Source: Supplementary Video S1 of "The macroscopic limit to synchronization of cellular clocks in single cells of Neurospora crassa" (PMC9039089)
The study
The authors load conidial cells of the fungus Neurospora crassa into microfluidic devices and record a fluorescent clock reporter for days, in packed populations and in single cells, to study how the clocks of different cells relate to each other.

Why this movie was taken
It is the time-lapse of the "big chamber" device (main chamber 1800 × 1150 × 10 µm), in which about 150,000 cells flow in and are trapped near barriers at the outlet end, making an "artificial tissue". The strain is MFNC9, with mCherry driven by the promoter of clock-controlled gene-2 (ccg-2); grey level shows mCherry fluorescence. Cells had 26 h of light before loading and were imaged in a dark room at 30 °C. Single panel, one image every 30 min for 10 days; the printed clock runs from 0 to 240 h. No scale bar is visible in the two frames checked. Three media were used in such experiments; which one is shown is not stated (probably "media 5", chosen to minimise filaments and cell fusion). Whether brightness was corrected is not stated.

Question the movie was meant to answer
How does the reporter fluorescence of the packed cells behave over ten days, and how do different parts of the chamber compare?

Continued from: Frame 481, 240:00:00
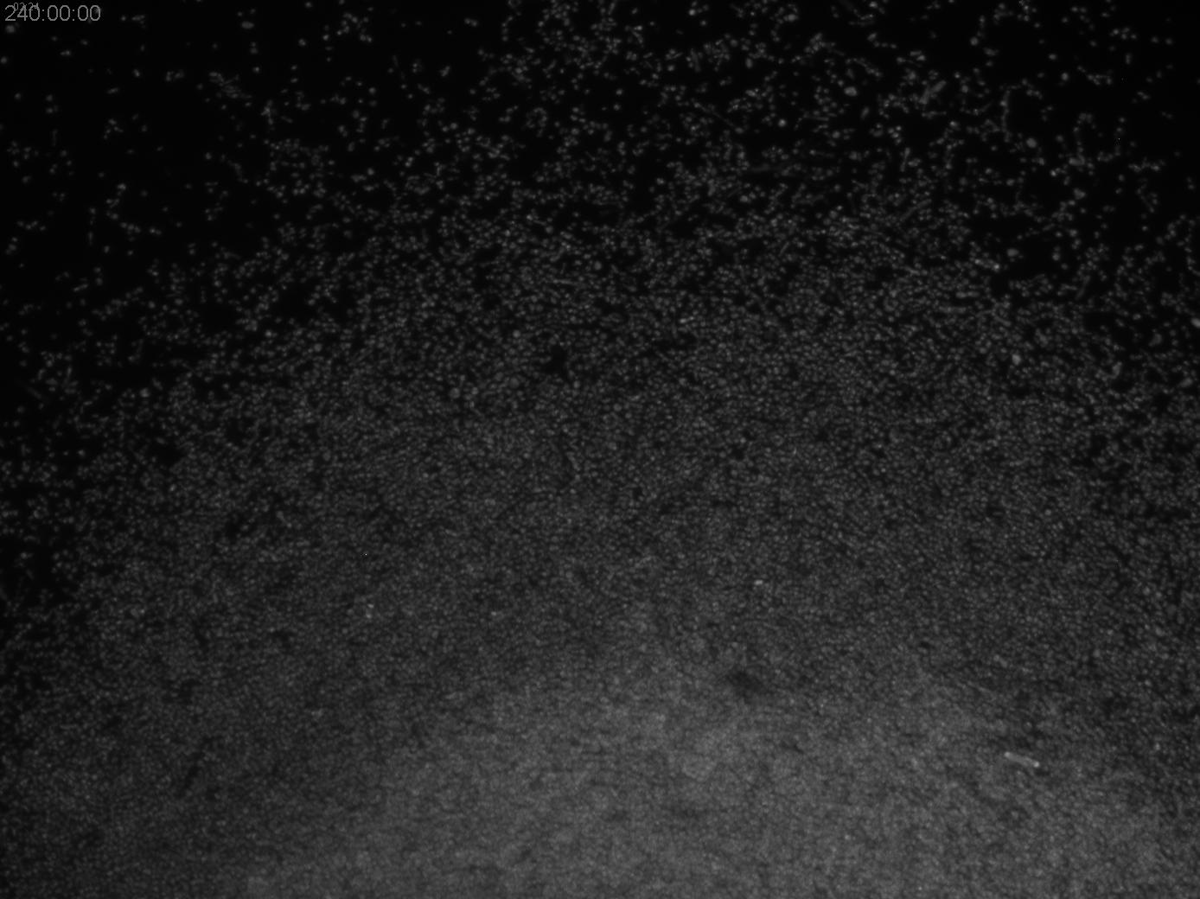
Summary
Neurospora conidia can each run a clock: in other work, the White Collar complex activates *frq*, and FRQ shuts that complex down until FRQ is inactivated, over about 22 h. The clock also drives *ccg-2*, whose promoter makes mCherry here. Slow maturation and loss of mCherry smooth and delay that output.

The trap wedges conidia into a dense core with a scattered edge. Brightness jumps about 9% everywhere in the first half hour, probably as the optics settle. After a broad maximum near 15 h the signal falls by about two-fifths by 240 h, mostly before 75 h. Shared rises interrupt the fall: about 5% from 44 to 51.5 h, 2% from 74 to 78 h, 8% from 89 to 103 h, and 11% from 136 to 155 h, with a broad high to about 175 h. A slow decline follows, with a faster drop after 233 h. The core stays put, while loose cells regroup at about 45–52, 55–60 and 91–101 h, and along one flank at 102–106 h. Most conidia remain round, with few filaments.

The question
The packed conidia lose mCherry over ten days and carry shared, low swings on that loss. The peaks near 51.5, 78 and 103 h are 25–26 h apart, with a faint shoulder near 124 h, but the first gap (15 to 51.5 h) is about 36 h, so the spacing is only roughly daily. The swings nearly vanish after about 180 h. Dense and sparse zones turn together without a visible lag, and bright, dim and isolated cells follow; the brighter core probably reflects stacked cells more than stronger expression. In other work with this device, fields of view stayed in phase (Kuramoto K above 0.91), whereas isolated cells in droplets did not (K about 0.03; PMC11189396).

The movie does not prove that the clock makes these swings. Equal, simultaneous, proportional changes are also what drifting illumination or conditions would give: a one-image flicker at 205.5 h dims everything by about 2.5%, and two of the rises overlap edge disturbances. In droplet experiments the traces were normalised with rhodamine B to remove such biases (PMC7495483). A reference dye and a constitutive reporter would settle this.

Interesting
First, single conidia go dark in place, mainly after about 150 h: nearly 200 of some 7,400 followed cells lose a substantial part of their fluorescence by 240 h while their neighbours keep theirs. One long rod empties from one end. I am confident of the loss and less sure of the cause; leakage through failed membranes is likely, and a dead-cell dye would test it.

Second, some conidia stay brighter than their neighbours from 30 to 240 h, including an isolated bright cell above the core. This suggests lasting cell-to-cell differences, perhaps in nuclear number, since macroconidia are often multinucleate, or in mCherry turnover. I am fairly sure of the persistence, but unsure of the cause. A nuclear marker and a second, constitutive reporter would test it.

Third, most conidia persist for ten days without visible germination. They may be held quiescent by limited nutrients or crowding; sparse cells also stay round, which makes crowding alone less likely. Conidia also look smaller and crisper by 30 h, but a focus change is the likelier reason. Confidence is moderate for arrest and low for its cause. A viability stain and a switch to rich medium at 240 h would help.

